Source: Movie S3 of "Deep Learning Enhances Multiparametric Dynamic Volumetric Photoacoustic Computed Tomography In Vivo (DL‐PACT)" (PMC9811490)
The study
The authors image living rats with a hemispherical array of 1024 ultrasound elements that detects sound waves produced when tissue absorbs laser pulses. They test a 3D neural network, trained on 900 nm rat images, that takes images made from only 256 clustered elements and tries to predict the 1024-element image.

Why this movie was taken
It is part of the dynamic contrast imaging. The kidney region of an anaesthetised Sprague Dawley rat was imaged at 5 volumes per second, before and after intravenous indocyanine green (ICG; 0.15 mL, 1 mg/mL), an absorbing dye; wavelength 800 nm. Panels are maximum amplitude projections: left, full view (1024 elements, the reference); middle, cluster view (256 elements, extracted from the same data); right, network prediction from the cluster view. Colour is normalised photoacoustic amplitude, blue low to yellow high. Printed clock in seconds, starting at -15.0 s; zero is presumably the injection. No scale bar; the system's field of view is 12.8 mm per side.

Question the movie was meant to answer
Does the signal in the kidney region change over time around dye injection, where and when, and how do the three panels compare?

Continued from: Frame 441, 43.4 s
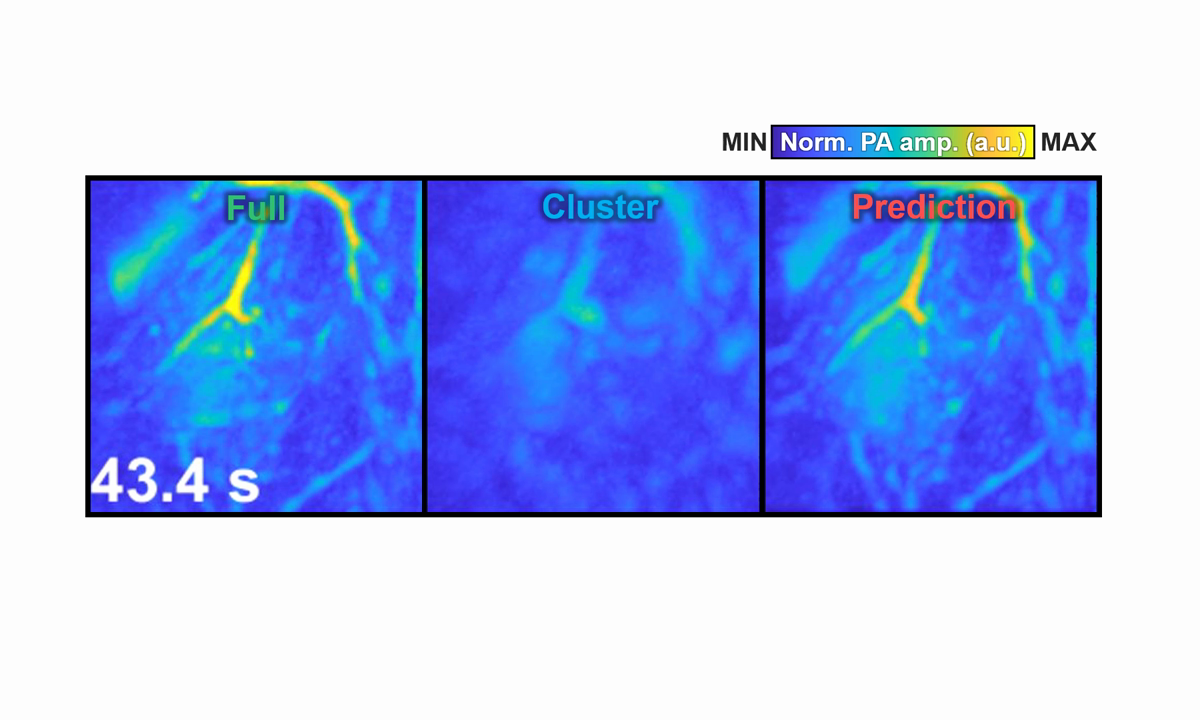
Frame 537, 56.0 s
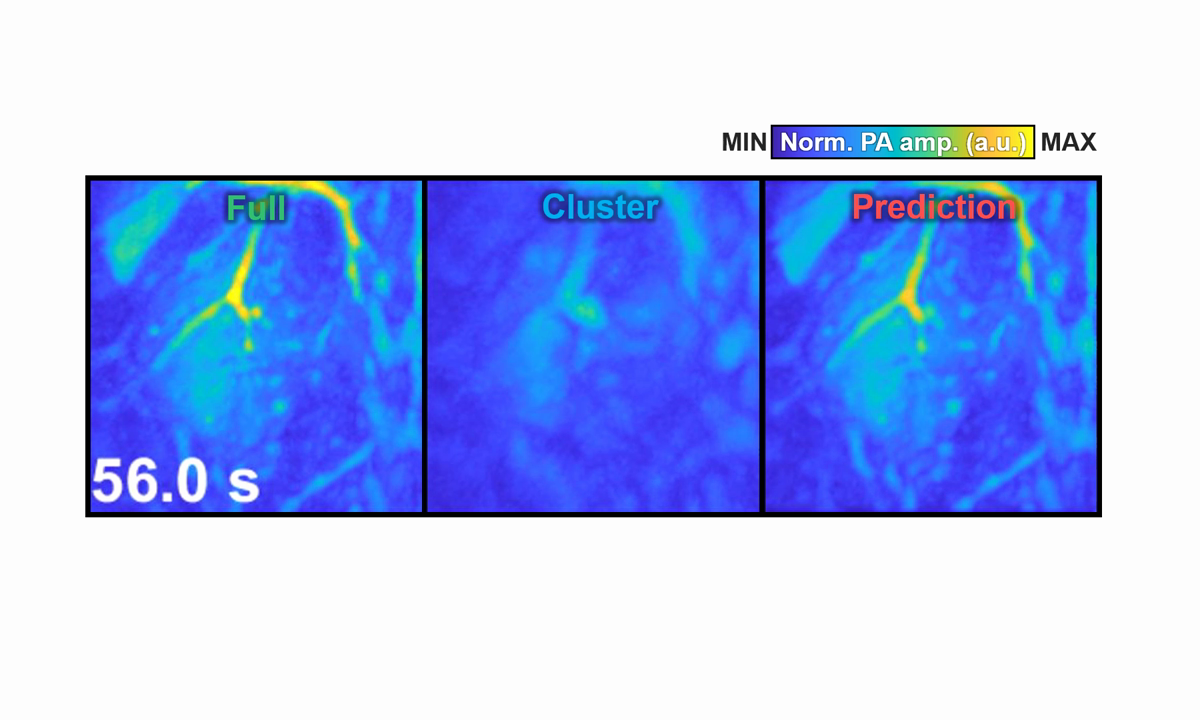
Dye is probably still moving slowly from blood to liver, under much larger but brief breathing effects. Between breaths the liver's brightest part rises further while the upper neighbouring vessel keeps falling and the kidney drifts down only slightly. That opposite movement favours retention in hepatocytes over dye in sinusoidal blood, though it does not prove it.

Breaths continue about every 1.2 to 1.3 s. The fork fades at 44.8 and 47.4 s, and the liver narrows while bands cross the kidney at 49.8 and 55.0 s; each reverses within a few volumes. The two appearances alternate across successive breaths, so they probably show the same movement sampled at different points.

At about 55.4 s, just after a breath, the fork settles about 0.1 mm to one side, if each panel spans 12.8 mm, and has not returned by 56.0 s. The liver's outline and brightness change with it, so part of its level at the end of this interval is positional.

Two patches along the large vessel's former lower course, toward the edge of the field, have also brightened gradually. They could be another organ or a slowly filling bed; the movie does not identify them.

The prediction follows the fork's losses, the shift and the patches, but again draws a smooth kidney at 49.8 s. The cluster view shows the liver only faintly, and no clear bands.

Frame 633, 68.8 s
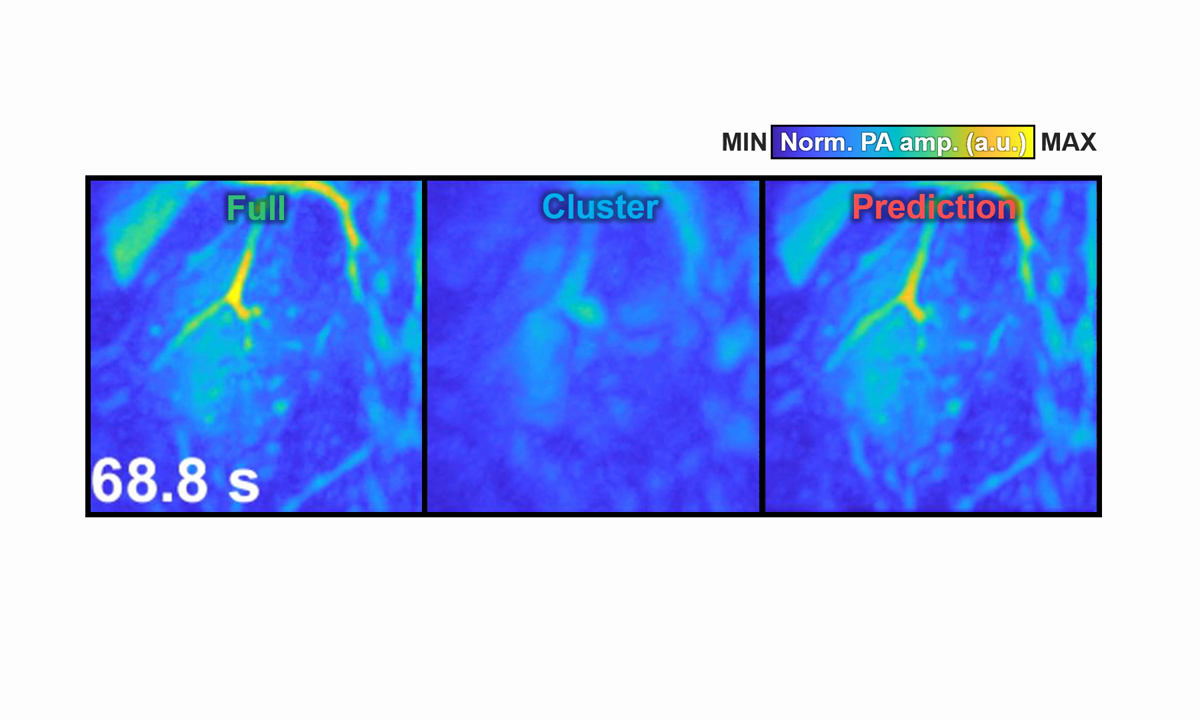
The liver keeps gaining dye signal while the vessels lose it. In the resting position after 56.0 s, with the organs no longer shifting, the liver's brightest part rises further to about two thirds of the display range, and the upper neighbouring vessel falls over the same time. The lasting shift near 55.4 s cannot explain a trend that continues after it. The kidney stays almost level.

This divergence favours hepatocyte uptake over dye-laden sinusoidal blood, which should fall with the vessels. It is not decisive: haemoglobin, and the skin and muscle over the kidney, could mask a loss of dye there, and no wavelength separates dye from blood.

The large vessel's lower course does not refill as a continuous band, but the patches along it are brighter than before the shift and roughly steady in this interval.

Breaths go on as before. At 60.2 and 66.4 s the liver narrows and brightens as bands cross the kidney; at 59.0, 64.0 and 65.2 s the fork fades instead. Each recovers within a fraction of a second.

The prediction keeps the steady pattern and the fork's losses, with a clearly weaker liver and smoothed kidney bands. The cluster view shows the liver only faintly, though slightly brighter than earlier.

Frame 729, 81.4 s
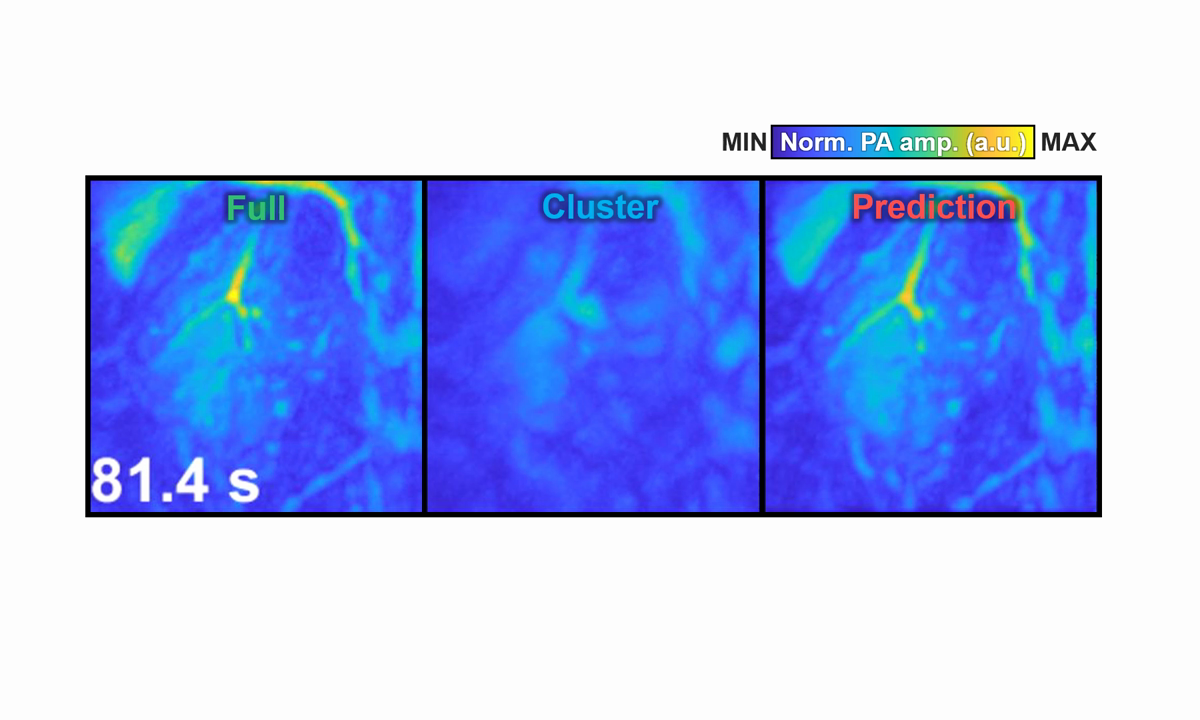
The liver still gains slowly and the vessels still lose slowly, so clearance of ICG from blood continues at a rate that is small but probably detectable here. Between breaths the liver's brightest part edges up, the oblique vessel falls a little and the upper vessel probably does too, and the kidney stays moderate. The large vessel's lower course does not refill as a band; the patches along it stay bright.

Breathing explains the departures. At 75.0 and 77.4 s the liver narrows and brightens while bands cross the kidney. At 74.0 and 80.0 s the fork nearly disappears and the liver's outline spreads. Each reverses within a few volumes. At 81.4 s the fork weakens again, especially its branch along the kidney's upper edge, while the kidney becomes patchier and the liver's outline shifts. The branch was strong at 80.6 s, so dye washout should not dim it this abruptly, and a breath is likelier.

The prediction weakens the edge branch at 81.4 s, but less than the reference, and smooths the kidney's bands. The cluster view shows a softer fork and no clear bands.

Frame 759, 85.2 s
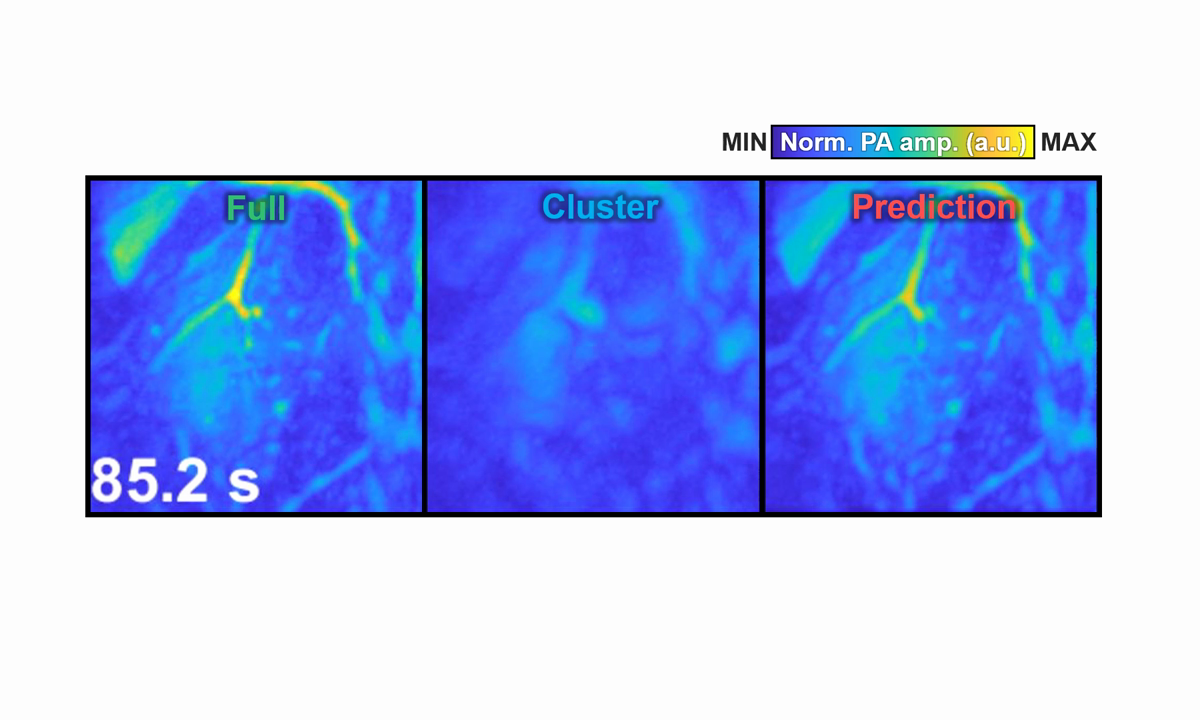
Breathing produces two distinguishable appearances of the abdominal organs here, while the dye distribution is too slow to change visibly in under 4 s. The fork's branch along the kidney's upper edge is back by 81.6 to 82.0 s. At 82.4 s, and again at 83.6 s, both stem and edge branch fade sharply; they are strong again by 82.8 s and largely back by 84.0 s. At 84.6 s the fork is strong, but the liver narrows and brightens while bands cross the kidney, and all of this reverses by 84.8 s.

Blood loss and refilling, or dye washout, would hardly reverse in so short a time. The three events come 1.0 to 1.2 s apart, close to the breathing rhythm seen throughout, so they are probably successive breaths caught at different points of the movement rather than two kinds of event. Between them, the liver keeps its raised signal and the kidney stays moderate.

The prediction follows the fork's losses and returns. At 84.6 s it narrows the liver too but leaves it much dimmer than the reference, and it omits the kidney bands. The cluster view softens the fork at 83.6 s and shows the liver only faintly.

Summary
Blood carries two absorbers here: haemoglobin throughout, and plasma-bound ICG after injection. Before zero, haemoglobin shows the forked vessel, kidney and large vessel, while breaths about every 1.2 to 1.3 s briefly disturb the organs. The large vessel's lower course then fills twice, at 4.2 to 4.4 s and again by 7.0 s, with a return to baseline near 6.2 to 6.6 s; this is probably the bolus arriving in two pulses. The kidney rises clearly at 8.8 s, peaks at about 10 to 10.6 s, and keeps most of that rise. This fits passage through vein, heart and lungs, then renal capillaries.

The fork and upper neighbouring vessel brighten from about 7 to 8 s to a plateau by about 12 to 14 s. From 19 s to the end the liver brightens, quickly to 30 s and more slowly after a pause, while the upper and oblique vessels eventually fall. That divergence favours hepatocyte uptake, although sinusoidal dye is not excluded. The kidney shows no further build-up, which fits its minor role in ICG removal. Breaths are brief and reversible, but three small shifts (about 14, 17.5 and 55.4 s) last longer, so levels across them are not strictly comparable.

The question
Yes, the signal changes, in sequence: lower vessel (4.2 s, cleared by about 10.6 s), fork and upper vessel (starting at 7 to 8 s), kidney (8.8 s, peak by 10.6 s), tissue generally (by 14 s), then liver (rising to 85.2 s). The movie answers timing and location clearly, but the cause only partly: there is one animal, no dye-free injection, one wavelength, and skin and muscle projected over the kidney.

The prediction follows this sequence, including both pulses, and restores most structure, but weakens the fork and late liver signal and smooths kidney bands (84.6 s). The cluster view carries the vessel pulses and the kidney rise as blurs, and the liver's rise only faintly.

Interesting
1. The liver gains while blood loses. From 31 to 85 s the liver's brightest part climbs from about half to two thirds of the display range as the upper vessel falls, and the trend continues after the 55.4 s shift. I am fairly confident of the divergence, less that the dye is inside hepatocytes. A blocker of hepatic uptake transporters, longer recording and spectral separation of dye from haemoglobin could test it.

2. The large vessel fills, empties and refills within 3 s, a gap that includes a volume with the organs at rest. A two-step injection or flush is my guess; interrupted venous return is another. It matters because kidney transit time depends on which pulse is counted. A logged, pump-driven injection with Doppler of the vessel could settle it.

3. Two patches along the large vessel's former lower course brighten gradually from about 30 s, more like the liver than like the vessels, with a step at the 55.4 s shift. They could be another liver lobe, gut wall or a slowly filling bed. I am confident they brighten, unsure what they are. Depth-resolved views or co-registered ultrasound could identify them.

